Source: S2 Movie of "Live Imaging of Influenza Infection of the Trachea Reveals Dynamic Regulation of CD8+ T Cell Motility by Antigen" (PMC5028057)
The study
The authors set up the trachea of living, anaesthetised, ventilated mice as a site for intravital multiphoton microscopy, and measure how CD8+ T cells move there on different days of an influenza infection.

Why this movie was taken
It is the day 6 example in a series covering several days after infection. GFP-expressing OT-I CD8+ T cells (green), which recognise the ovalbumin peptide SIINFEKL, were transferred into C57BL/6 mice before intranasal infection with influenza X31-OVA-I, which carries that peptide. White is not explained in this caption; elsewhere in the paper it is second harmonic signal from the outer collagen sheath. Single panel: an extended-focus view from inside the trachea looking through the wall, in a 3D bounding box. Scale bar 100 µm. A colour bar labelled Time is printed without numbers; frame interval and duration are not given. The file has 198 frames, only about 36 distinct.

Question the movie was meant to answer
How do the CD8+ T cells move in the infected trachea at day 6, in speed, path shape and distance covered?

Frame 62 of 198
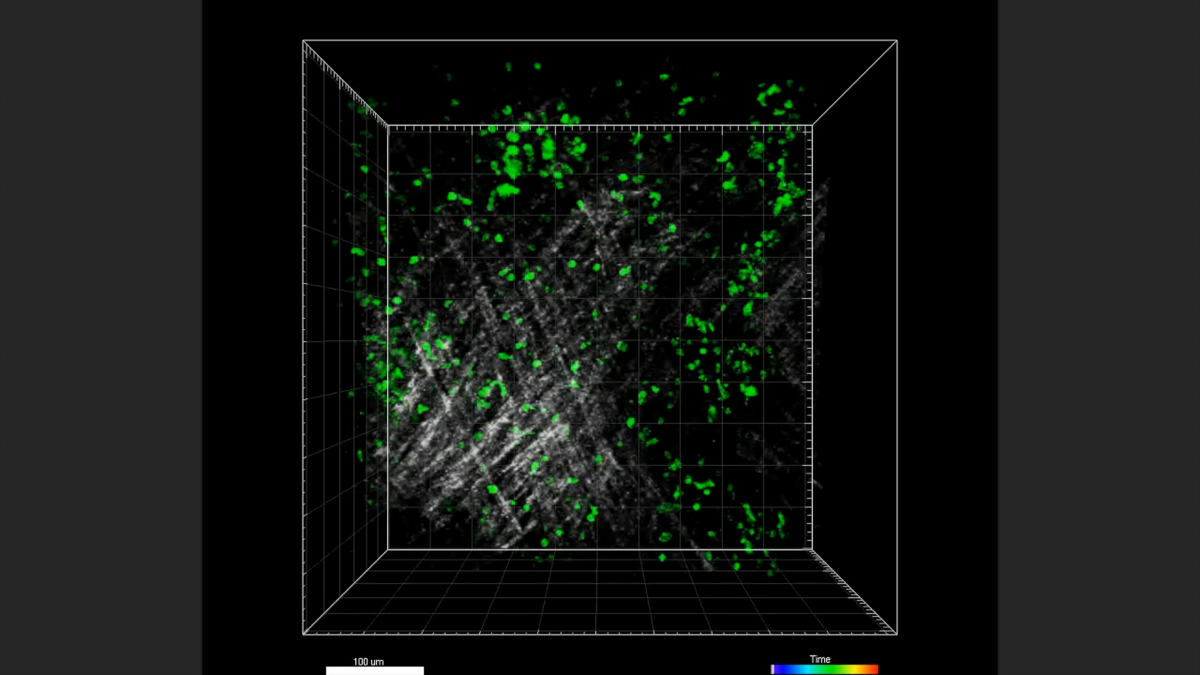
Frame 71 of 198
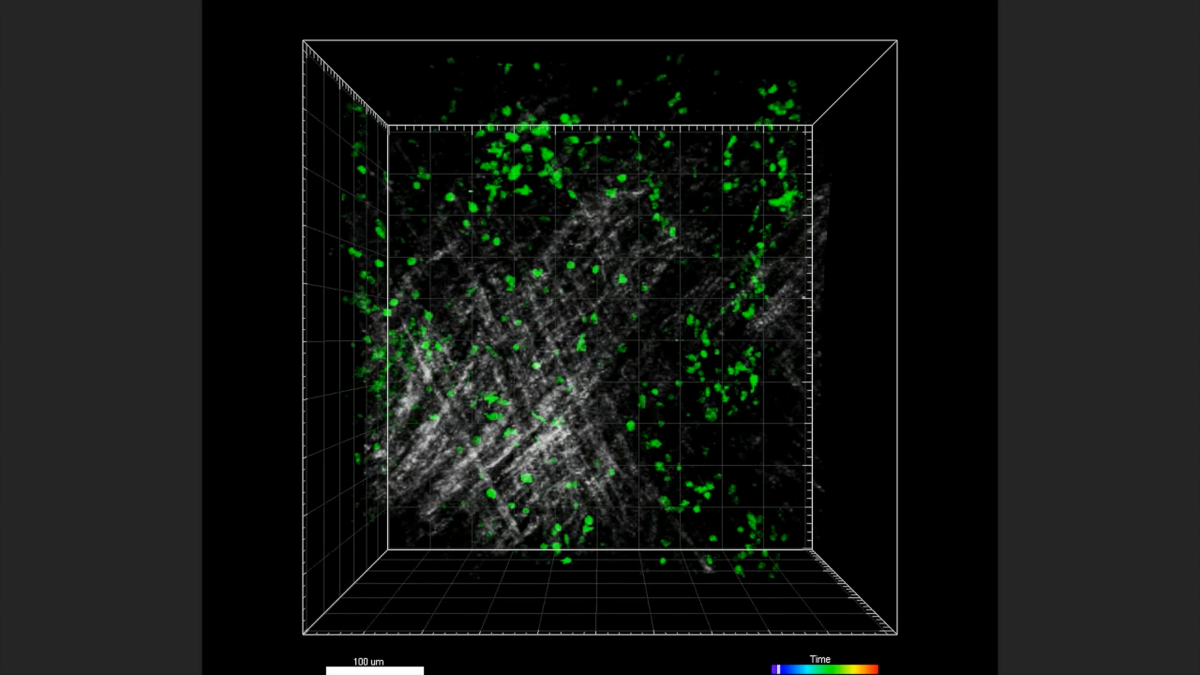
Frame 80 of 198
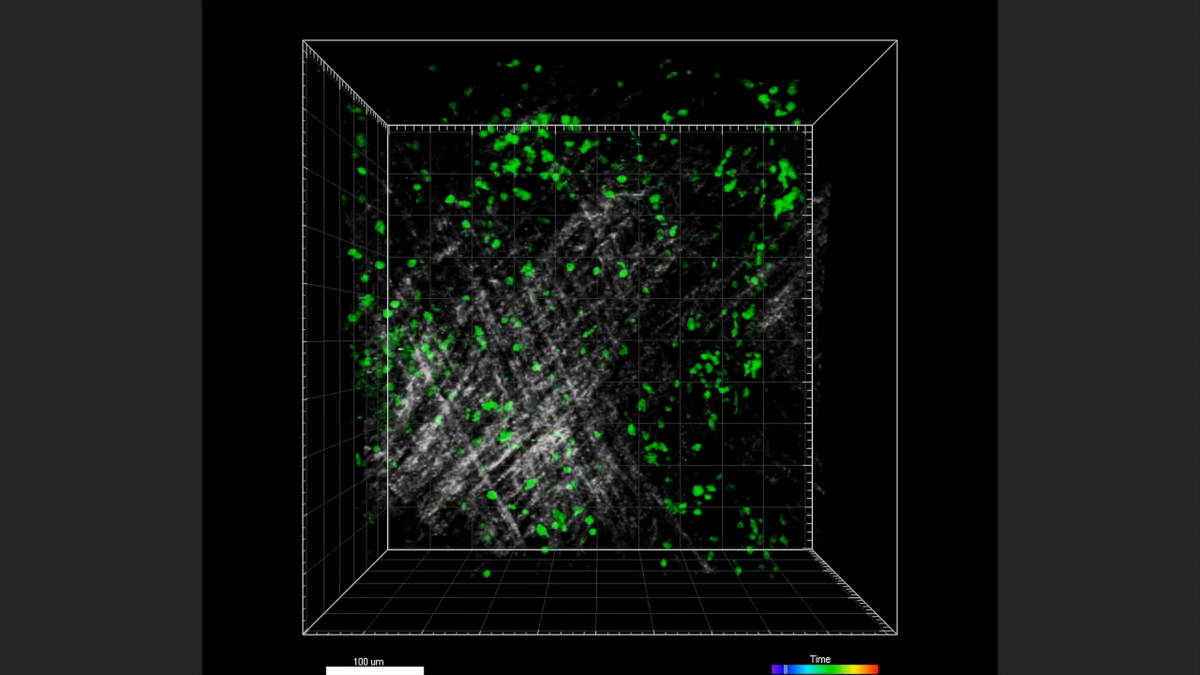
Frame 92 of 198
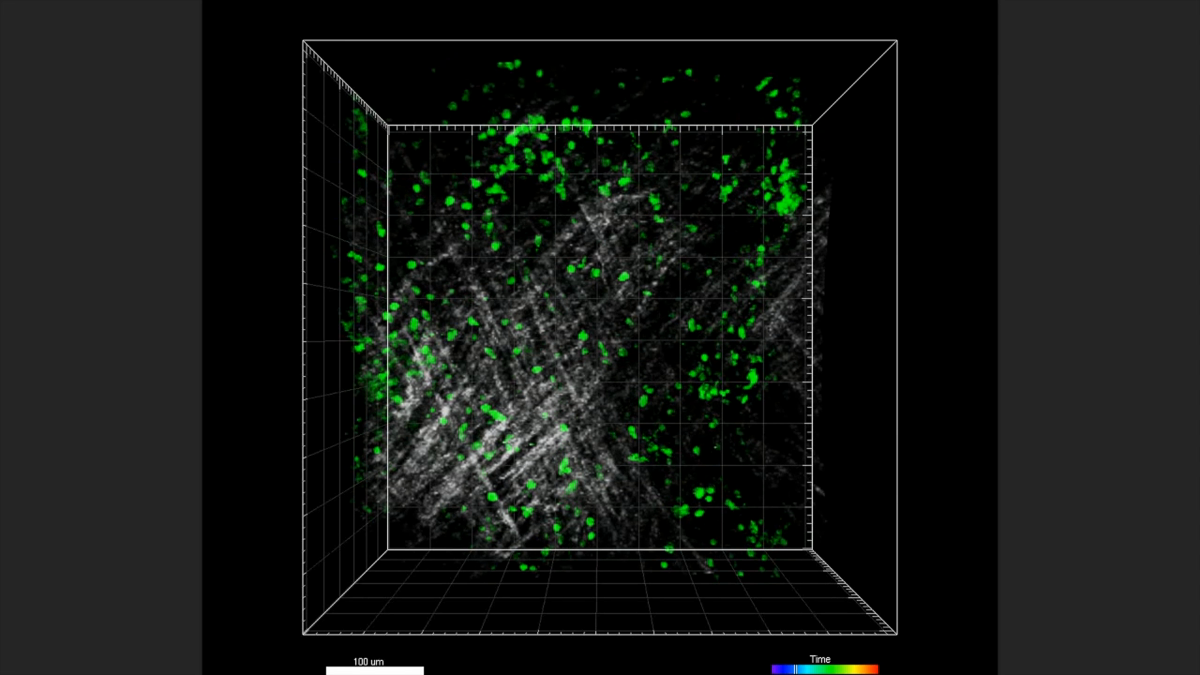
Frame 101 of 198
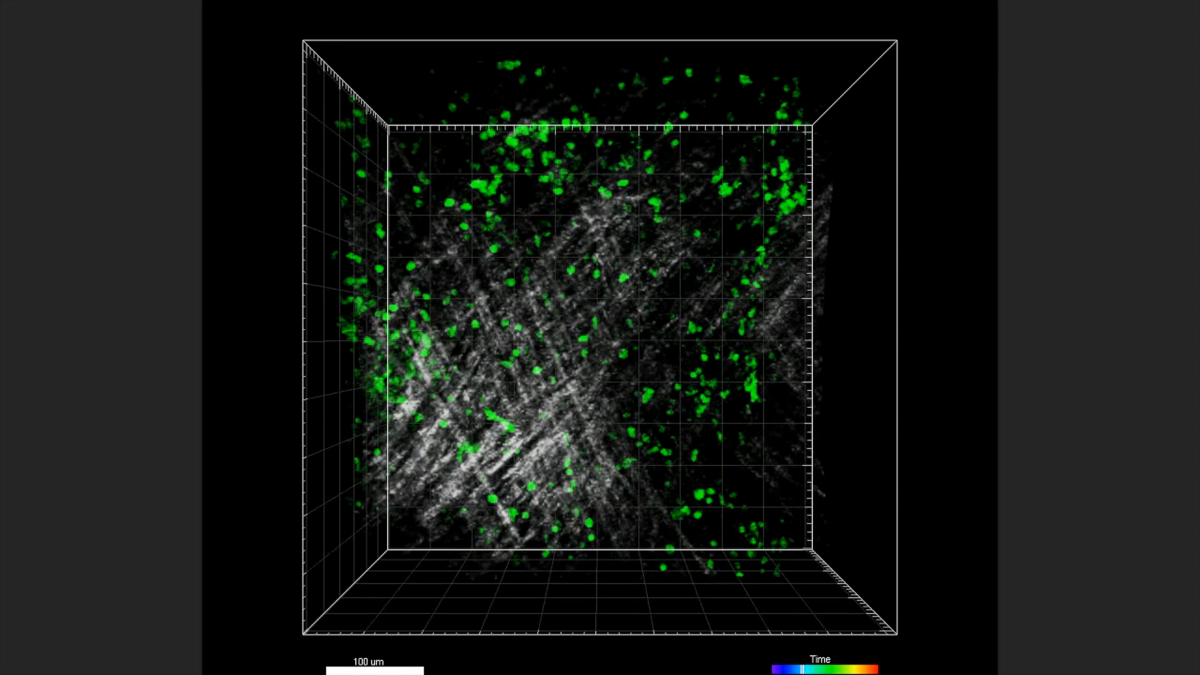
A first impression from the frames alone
The T cell population becomes quieter during the recording itself. Measured in the earlier notes: the share of GFP bodies shifting less than 3 µm per image, after removing shared tissue movement, rises from just over half to about three quarters. Collagen does not become more alike from image to image. Inference: progressive arrest could come from antigen engagement, but a change of temperature, perfusion, anaesthesia or light dose would act on all regions together, as seen. If the cause is technical, the average speed for this day depends on when in the session the movie was taken, which would bias comparisons between days. Residual non-rigid tissue movement early on, when most of the 12-15 µm slide occurred, could also inflate early motility.

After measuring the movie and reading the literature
T cells slow down while being filmed
In a day 6 movie of virus-specific T cells in an infected mouse windpipe, a growing share of cells stop moving as filming goes on; a day 8 movie does the same more strongly, but a day 7 movie does the opposite, and the cause was not tested.

The tests that would name a cause could not be run: no temperature, perfusion, laser or antigen record comes with these movies, and no second day 6 mouse is public. The strongest evidence against a general rule is that one movie, day 7, goes the other way.

What is seen is solid. On day 6 the paper describes OT-I T cells as fast and rarely arrested. Within this movie that fits the start better than the end. After removing tissue movement, the share of cells moving less than 3 µm between images rises from 0.70 to 0.84, in 25 of 28 tissue blocks, and large steps halve. The same cells slow: 134 of 184 long-tracked bodies, though 50 did not. A tracking-free measure agrees, while collagen similarity stays flat.

Early tissue sliding could have faked this, and drift does fall in parallel. Yet registering on collagen alone, tile by tile, keeps the change (0.66 to 0.83). Adding the early drift and smooth warps to late images barely alters the quiet share; three times the early parallax lowers it only to 0.79. A fine warp of 3 px rms can mimic most of the effect, but measured collagen jitter is about 0.3 µm. Motion in depth cannot be checked in a projection.

Across movies the picture is mixed. Day 8 falls quiet strongly (0.71 to 0.95; 20 of 21 blocks), with a decay time of about 9 min. Day 9 changes little in an hour, day 10 modestly and with a collagen confound, and day 7 speeds up (2 of 16 blocks become quieter). The high-magnification day 8 movie is too sparse in time to test. Clear slowing is therefore present in two of five comparable movies, one per day, so day and session effects cannot be separated.

The paper holds a relative of this finding. Fig 7 plots day 7 velocity against session time: flat in untreated mice, falling after peptide-MHC blockade at 37 °C, flat and fast at 35 °C with the objective heater off. No such plot exists for other days. The day 6 and 8 movies, whose captions mention no blocking, show a similar fall. One inference is that the preparation itself slows fast cells in some sessions; day 7, day 9 and Fig 7B argue against a simple form of it. Antigen-driven arrest remains open, since added peptide slows OT-I cells in spleen. Low oxygen can also stall T cells, though these mice were ventilated with oxygen.

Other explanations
(1) Progressive antigen-driven arrest, about 0.3. For: blockade raises speed in the paper; cognate peptide decelerates OT-I cells in spleen (PMC3063765). Against: a slow, days-long process would have to fall within the filmed session in two movies; no antigen signal is imaged. Needed test (blockade or antigen-null virus with session-time plots, day 6) cannot be run here. (2) Residual tissue motion, about 0.05. For: drift and jitter fall together with motility (rho 0.76). Against: their step-to-step changes do not correlate (-0.27), warp and parallax controls fall short at measured amplitudes, collagen-only registration keeps the trend, and day 8 shows more slowing while its collagen becomes less alike (0.81 to 0.75). Depth motion is not excluded. (3) Detection, brightness or crowding, about 0.05. For: day 6 detections rise 14%. Against: chance matches <3 µm do not rise (0.105 to 0.091), all brightness thirds agree, day 8 detections fall. (4) Light damage, part of the technical group: blob brightness does not fall (50 to 52) on day 6, which settles nothing because the display is scaled. (5) Low oxygen: very low pO2 slows T cells (PMC6423744), but mice were ventilated with 100% O2; local ischaemia untested. (6) Cell turnover alone, about 0.05: opposed by 134 of 184 long-tracked cells slowing.

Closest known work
Nearest: PMC5028057 (source, opened). Same: T cell velocity in infected trachea falling over about 10-25 min of imaging (Fig 7C). Differs: that is day 7, after peptide-MHC blockade at 37 °C, with flat untreated controls. Left as new: a similar fall in the day 6 and day 8 example movies, whose captions mention no blocking, and an opposite trend in the day 7 movie. PMC3063765 (opened, extracts): OT-I cells in Listeria-infected spleen decelerate after added cognate peptide; similar slowing, but triggered and in another organ. PMC6423744 (opened, extracts): T cells very slow below 5 mmHg oxygen and revived by 100% O2; a physiological cause, in tumours, no spontaneous session decline. PMC4431811 and PMC12759063 (abstract openings only, not opened): experimental confounds in motility statistics; a motility database. Seven searches of open PMC titles and abstracts found no report of spontaneous within-session slowing of CD8 T cells in trachea; such details usually sit in methods or figures, so absence is weak evidence.

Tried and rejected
Uneven frame interval (cursor even). Rigid drift, smooth warps, parallax, detector setting, dropout, crowding, brightness. Fine 20-px warps of 3 px rms can imitate most of the change but are about ten times the measured collagen jitter. Rounding as an independent sign of arrest: too small to use on day 6 (1.36 to 1.34) or day 8 (1.33 to 1.28), and it went the other way on day 9 (1.31 to 1.35). S13 as same-day check for day 8: too coarse in time. First tracking script failed on a library argument and was rerun. Full 3D registration is impossible from a rendered projection. My first draft wrongly said a short stretch of text was unread and treated Fig 5 as covered by its caption; Fig 5 is now opened.

